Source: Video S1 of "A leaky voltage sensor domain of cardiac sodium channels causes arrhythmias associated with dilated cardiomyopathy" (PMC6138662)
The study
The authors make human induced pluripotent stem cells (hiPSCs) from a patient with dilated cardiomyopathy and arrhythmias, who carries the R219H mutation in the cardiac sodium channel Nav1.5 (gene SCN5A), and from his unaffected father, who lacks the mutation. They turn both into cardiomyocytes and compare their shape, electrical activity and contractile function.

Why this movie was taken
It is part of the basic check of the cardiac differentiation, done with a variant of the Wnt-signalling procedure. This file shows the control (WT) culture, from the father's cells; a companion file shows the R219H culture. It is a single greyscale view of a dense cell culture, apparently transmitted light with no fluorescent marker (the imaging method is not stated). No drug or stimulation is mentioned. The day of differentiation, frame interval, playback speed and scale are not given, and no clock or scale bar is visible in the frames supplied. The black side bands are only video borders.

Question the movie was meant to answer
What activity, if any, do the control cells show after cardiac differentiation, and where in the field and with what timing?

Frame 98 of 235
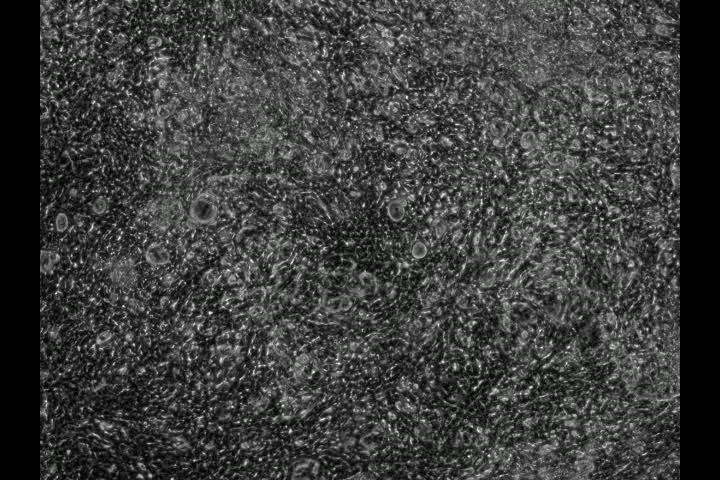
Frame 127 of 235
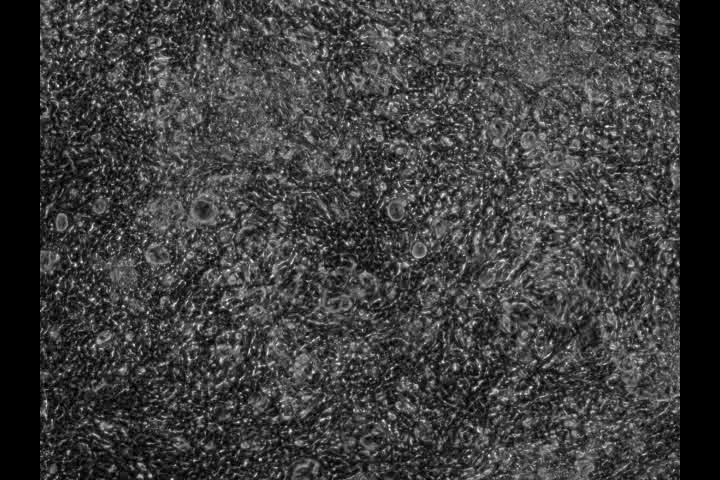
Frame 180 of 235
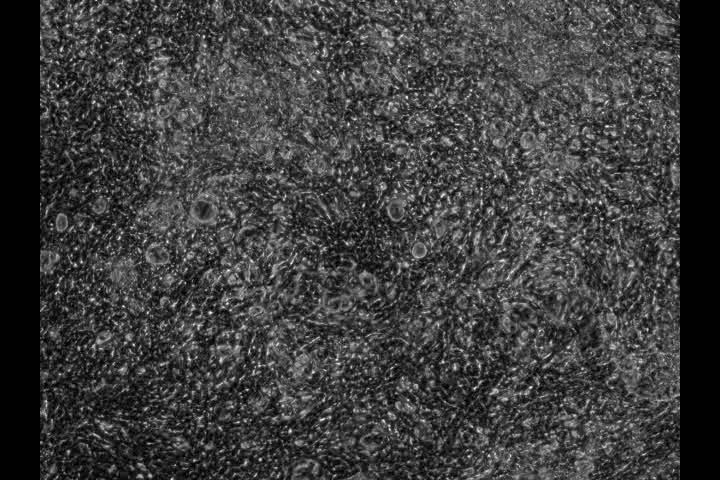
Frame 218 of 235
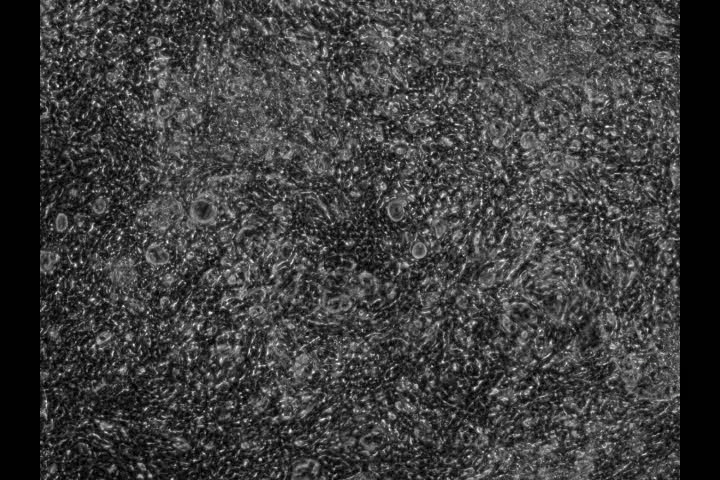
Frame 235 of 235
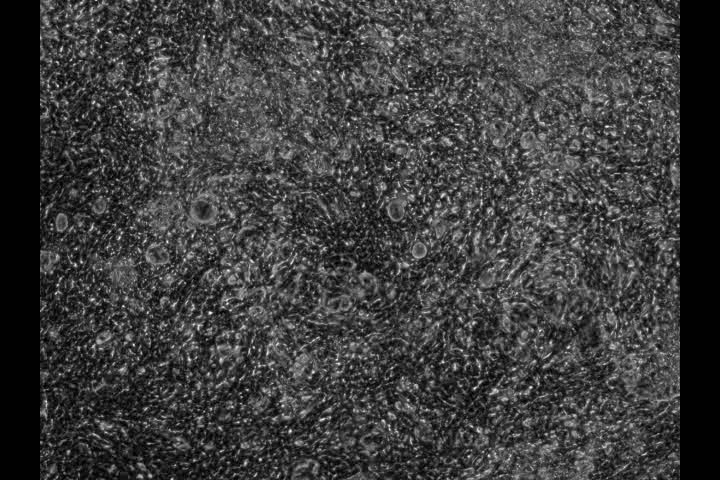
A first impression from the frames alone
The early beat falls almost exactly halfway through a cycle, as if a hidden pacemaker ran at twice the visible rate. The kymograph places contractions near frames 149, 157, 173 and 189. The nine intervals from frame 8 to 149 average about 15.7 frames, so half a cycle is about 7.8. The early beat comes about 8 frames after its predecessor, and the next beats follow about one full cycle later. The notes read this as a premature excitation that reset the pacemaker. Another model gives the same timing: a source fires about every 7.8 frames, only every second impulse normally excites the sheet (2:1 exit block), and one extra impulse got through. Later beats would then follow the opposite parity without any reset, as seen here. The weaker contraction fits either model, because short intervals reduce the force of heart muscle. With one event and onsets good to about one frame, the half-cycle match could be chance, so the hidden source is a guess.

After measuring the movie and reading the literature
One early heartbeat, but no hidden double-speed pacemaker shown
A sheet of healthy-donor heart cells gave one weak extra beat roughly half a cycle early, just as it finished relaxing, and then carried on from it; nothing seen in the other cycles points to a second, faster pacemaker, though a small or silent one could have been missed.

The decisive tests cannot be run here: the movie has one event, no voltage signal and no drug. The hidden-pacemaker idea therefore stays untested electrically, and the pixels lend it no support.

The father's heart-cell sheet contracts together about every 16 frames. I tracked local motion, because the compressed file has frame-wide steps about every 25 frames. One of 15 contractions is early: onsets are 148.4, 156.5, 172.3 and 188.7, a coupling of 8.1 frames against a nine-interval mean of 15.66. It spans the field (98.5% of usable tiles), is 0.56-0.74 of normal depending on the measure, and the next beat follows 15.8 frames later. The observation stands.

'Almost exactly halfway' is softer: 0.52 of the mean but 0.59 of the preceding interval, while halves of ordinary intervals range over 6.9-8.4 frames. Frames lost during rest may add to that unevenness.

Opposite parity afterwards does not help, since any resetting premature beat gives it. A regular double-rate source fits poorly with ordinary intervals of 13.8-16.8 frames. In 12 ordinary cycles I found no field-wide mid-cycle beat; five had 1-4 of 798 tiles above a fifth of normal, seven had none. That is weak evidence. A small injected patch recurring each cycle was found only 17% of the time at a fifth of normal and 82% at 0.6. A small or silent source, as exit block would predict, could be missed. A lower-right rise in every ordinary beat is recovery from a reversed excursion at 5.7-6.6 frames, unrelated to cycle length; recoil is my inference, and its timing did not follow the neighbouring relaxation either.

A simpler account fits. The sheet falls below 20% of peak at 6.6-7.5 frames, so mid-cycle lies just past relaxation, where a premature beat can first be expected. Under a rough uniform window, chance puts a beat within 5% of mid-cycle 9% of the time. Against a plain early firing of the usual source, the early beat's onset order is less typical than any normal beat's (r = 0.93 v 0.985-0.997 after subtraction of the previous tail). Another origin or a re-entrant echo stays open.

The R219H movie shows no such event, but is no replicate. The paper uses the videos only to show beating and illustrates chaotic contraction and afterdepolarisations only in R219H cells. The nearest paper opened, on phase resetting in hiPSC spheroids, already includes hidden 2:1 ectopic beats in its model; irregular control clusters are also in print. Verdict: one real premature beat with reset, cause unknown; hidden double-rate source about 5%.

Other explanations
(1) Hidden double-rate source with 2:1 exit block: about 5%. FOR: ratio 0.49-0.59; opposite parity afterwards. AGAINST: parity is equally predicted by reset; with a regular source ordinary intervals should be even, but they run 13.8-16.8 frames. Mid-cycle motion is weak evidence only: in 12 of 12 ordinary cycles examined no field-wide mid-cycle beat appears; 7 of 12 cycles have no tile and 5 have 1-4 of 798 tiles above 0.2 of normal (with the next beat kept out of the window; the 13.8-frame cycle gave 22.8% of tiles with the longer window of a check, explained by the next beat entering it). Averaged over 12 cycles, 8 of 798 tiles exceed 0.1 from lag 8. SENSITIVITY IS POOR for small sources: an injected patch of 5x5 tiles present in every cycle was found 5% of the time at 0.1 of normal, 17% at 0.2, 60% at 0.3, 82% at 0.6; in one cycle only, 2% at 0.2, 12% at 0.3, 99.7% at 0.6. Thus only a large moving patch is made unlikely; a weak, tiny, silent or off-field source, which is what exit block would predict, is not excluded. (2) Chance match: 9% within 5% of half cycle, 16% within the observed half-interval range, assuming uniform coupling from 7 to 15.8 frames. (3) Re-entrant echo: about 15%; the less similar onset order allows it. (4) Artefact: under 2%. (5) A lower-right mid-cycle rise on every ordinary beat (10-16% of tiles) looked like the hidden source: it is recovery from a reversed excursion (-0.28 to -0.45) at 5.7-6.6 frames, not correlated with cycle length (r = -0.08). It also did not correlate with relaxation time of the top right (r = 0.08), so passive recoil is my inference, not shown.

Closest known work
Nearest: PMC12900431 (opened, passages): phase resetting of spontaneously beating hiPSC-CM spheroids by optogenetic stimuli, with a parasystole model in which 2:1-locked ectopic beats fall in the refractory period and stay hidden. Same: reset of human stem-cell heart tissue and a silent second source as an idea. Different: stimulated spheroids and patient records, not a spontaneous event in a sheet. PMC8346174 (opened, passages): 20% of control iPSC-CM clusters had arrhythmias on electrode arrays; so irregular beats in healthy lines are known. PMC4452796 (opened, passages): rat monolayers, ectopic activity and re-entry. PMC6773847 and PMC10915086 (opened, passages): beat-rate variability; stem-cell pacemaker arrays. PMC8178324, PMC7511828: abstracts only. Left as new: only this one unremarked event in this file.

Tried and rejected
Whole-frame difference: contaminated by compression steps. First mid-cycle search: flagged a reversed excursion, not a contraction. Onset maps: cannot locate an origin; early beat is the least typical. First sporadic-escape test: one short cycle contaminated by the next beat; repeated with a shorter window. Injection tests: show the mid-cycle null is weak for small sources, so I dropped it as strong evidence. R219H spacing of about 8.3-8.65 frames is near half the WT cycle, but frame rates are unstated and the paper reports faster single R219H cells (0.43 v 1.23 Hz): no evidence for a hidden WT rate.

